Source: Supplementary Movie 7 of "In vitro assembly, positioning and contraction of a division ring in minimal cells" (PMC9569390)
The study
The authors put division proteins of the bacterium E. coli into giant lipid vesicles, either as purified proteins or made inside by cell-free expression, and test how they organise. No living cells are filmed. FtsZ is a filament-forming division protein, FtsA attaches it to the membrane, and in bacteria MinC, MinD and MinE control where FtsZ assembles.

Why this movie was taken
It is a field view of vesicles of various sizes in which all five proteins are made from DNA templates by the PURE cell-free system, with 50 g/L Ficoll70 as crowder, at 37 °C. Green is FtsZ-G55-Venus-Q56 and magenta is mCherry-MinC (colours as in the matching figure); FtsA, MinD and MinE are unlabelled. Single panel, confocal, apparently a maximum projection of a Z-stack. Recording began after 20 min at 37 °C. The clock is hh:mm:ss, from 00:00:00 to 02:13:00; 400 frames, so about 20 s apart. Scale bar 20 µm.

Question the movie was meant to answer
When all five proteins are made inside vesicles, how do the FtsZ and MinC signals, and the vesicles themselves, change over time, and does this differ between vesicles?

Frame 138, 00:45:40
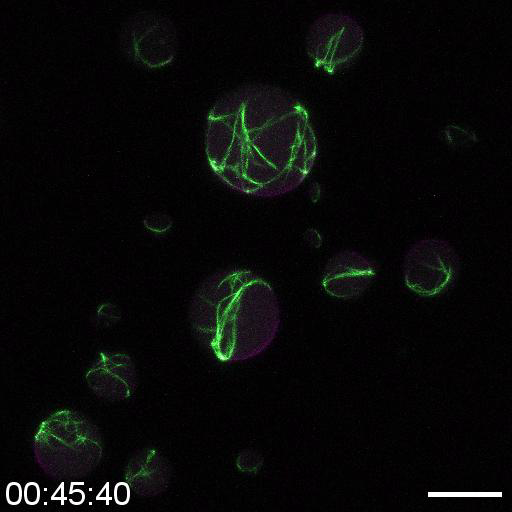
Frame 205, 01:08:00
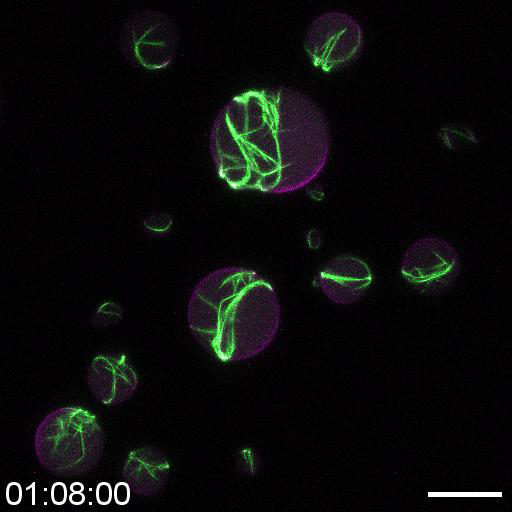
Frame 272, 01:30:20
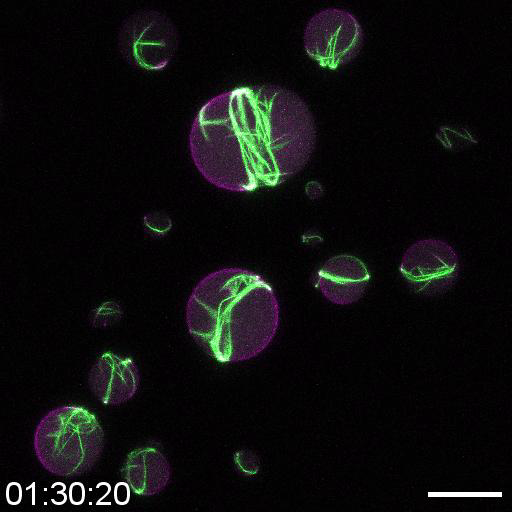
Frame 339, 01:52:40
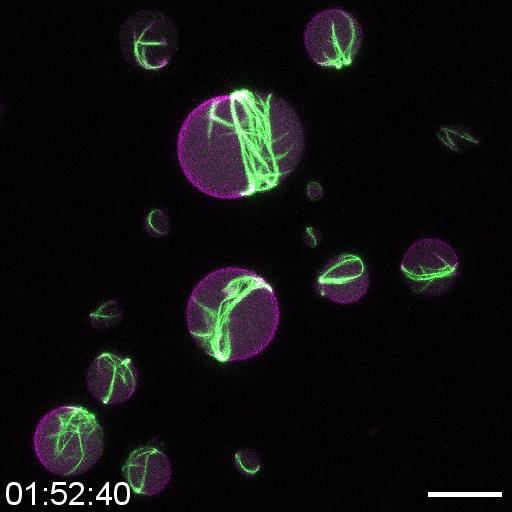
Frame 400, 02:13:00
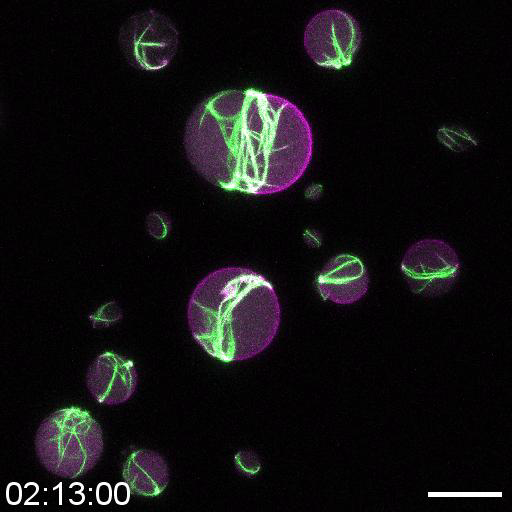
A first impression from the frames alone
Slow MinC loading and unloading on a bundle that does not dissolve. Seen: after a long near-static period, mCherry-MinC becomes strong on the hooked end, leaves and returns, as the notes report every 4-5 min, while the rim away from the bundle tends to dim. Frames 388 and 400 show strong overlap, frames 354 and 365 less. FtsZ persists through each load. Known: MinC binds FtsZ and antagonises its assembly. Inference: the bundle may be a second MinC binding site exchanging with membrane-bound MinD, giving a rhythm several times slower than the ~70 s oscillation in the neighbouring vesicle. A second, FtsZ-dependent oscillation mode would be new.

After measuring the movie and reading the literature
Division inhibitor slowly pulses on one filament bundle
In one artificial vesicle, after about 80 minutes without any large rhythm, the division inhibitor MinC abruptly began to gather on and leave one end of a bundle of FtsZ filaments about every five minutes, dimming elsewhere on the membrane as it did so, while the bundle showed no large loss.

What is untested comes first: this is a projection with only MinC labelled among the Min proteins, so direct MinC-FtsZ binding and the cause of the rhythm cannot be decided. The event is in 1 of 8 measured vesicles, for three cycles.

MinC carries the Min block on FtsZ assembly and is expected where FtsZ is sparse. In the second-largest vesicle, about 80 min pass without a large rhythm, though with step changes near frames 175 and 248. At frame 353 MinC on the hooked upper end of the FtsZ bundle jumps, then rises and falls every 14-15 frames, or 4.75 min. The rim dims as the hook brightens (correlation -0.94) and the vesicle total changes by under 1%, so this is redistribution, not focus or brightness. FtsZ shows no large loss, but a fifth of hook pixels are clipped and mid-bright bins fall by 4-7 levels at MinC peaks, so a small loss is possible.

On the hook, the pulse grows with FtsZ intensity, and low-FtsZ membrane a few pixels away goes the other way. The mid-bundle leads the hook by about 40-60 s. This fits a Min load on the FtsZ-rich hook. Against a simple 'FtsZ attracts MinC' rule, the other bundle end is bright in FtsZ yet weakly antiphase; membrane shape or a confined Min wave could pick the site instead.

The claim of a second oscillator made by FtsZ does not hold up well. Movie 5, lacking FtsZ, contains a vesicle that moves from fast flicker to switching over several minutes, albeit irregularly. The largest vesicle in this field has abundant FtsZ and oscillates at about 74 s, with MinC lighting filaments together with the membrane on the same side. The bottom-left vesicle reorganises close to the onset, so a shared trigger is possible. One further vesicle with slow rim variation was not resolved.

Supplementary Fig. 7a appears to follow this vesicle and stops at 'bipolar static'. Fig. 4c shows overlap at bundle ends without comment. I found no mention of the late pulse; Supplementary Figs 6 and 8 were not opened as images. The nearest paper reports in-phase MinC and FtsZ only without FtsA; liposome Min mode changes are known. What is left is a real, apparently unreported event in one vesicle, best read as a late Min mode change whose high phase lies on part of an FtsZ bundle.

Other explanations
1. A Min wave on membrane under or folded by the hook, with no MinC-FtsZ contact (about 28%). FOR: only the hook and mid-bundle load, not the bottom end; tapering MinC-rich patches where bundle ends meet membrane in Fig. 4c right; folds or debris at the constriction of the neighbouring vesicle in DIC; one label cannot separate them. AGAINST: amplitude follows filament intensity and turns negative within 3-4 px in low-FtsZ pixels.
2. FtsZ bundle stores MinC and itself sets the slow period (the reader's idea; about 10%). FOR: 4.75 min against 74 s next door, antiphase rim, near-closed budget. AGAINST: slow Min switching without FtsZ; fast rhythm with abundant FtsZ; 1 of 8 vesicles.
3. Artefact of focus, drift, bleed-through, scaling or stage (about 2%). AGAINST: drift below about 1 px, background s.d. 0.16, green not pulsing with it, rim of opposite sign, total near constant. Slight bundle movement at edges exists but cannot give the interior gain.
4. Shared trigger for the onset only: the bottom-left vesicle loses rim MinC from about frame 354 to 372. Chance and a common trigger are not separable.

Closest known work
Nearest opened: PMC9262947 (Godino 2022). Same: MinC and FtsZ co-localise and travel in phase in a cell-free Min system. Differs: that happens without FtsA; with FtsA the FtsZ pattern is antiphase to MinC. Left as new here: MinC cyclically loading one part of an FtsA-system FtsZ bundle that persists.
PMC6823393 (Godino 2019, opened): MinC membrane-lumen pulsing, other modes and mode transitions in liposomes; FtsA-FtsZ bundles less affected by Min waves than short filaments. Differs: liposome oscillations shown without an FtsZ bundle.
PMC9569390 (source, opened): mode changes and static overlap.
Abstracts only: PMC3618327 (E. coli MinC contacts two FtsZ regions), PMC9051478 and PMC6771821 (MinC-MinD copolymers), PMC2749335 (Min period can lengthen in cells).

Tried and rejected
- Drift, focus, bleed-through and scaling were checked and rejected as the source.
- Same pulse in other Movie 7 vesicles: not seen in the 7 others traced. The vesicle near (146,470) does show strong rim variation in all late windows and weak slow components (260-385 s) in its box mean. I did not trace its rim by angle, so slow or travelling behaviour there is unresolved.
- A clean slow period in FtsZ-free Movie 5: not found; only irregular slow switching.
- Testing whether every FtsZ-dense part loads: came out against, since the bottom end is weakly antiphase.
- FtsZ loss: none large, but small loss is not excluded because of clipping and a 4-7 level drop in mid-high bins.
- First region set had an empty lumen mask and the script crashed; redone.
- Not runnable: single-plane check, MinD label, mutants.

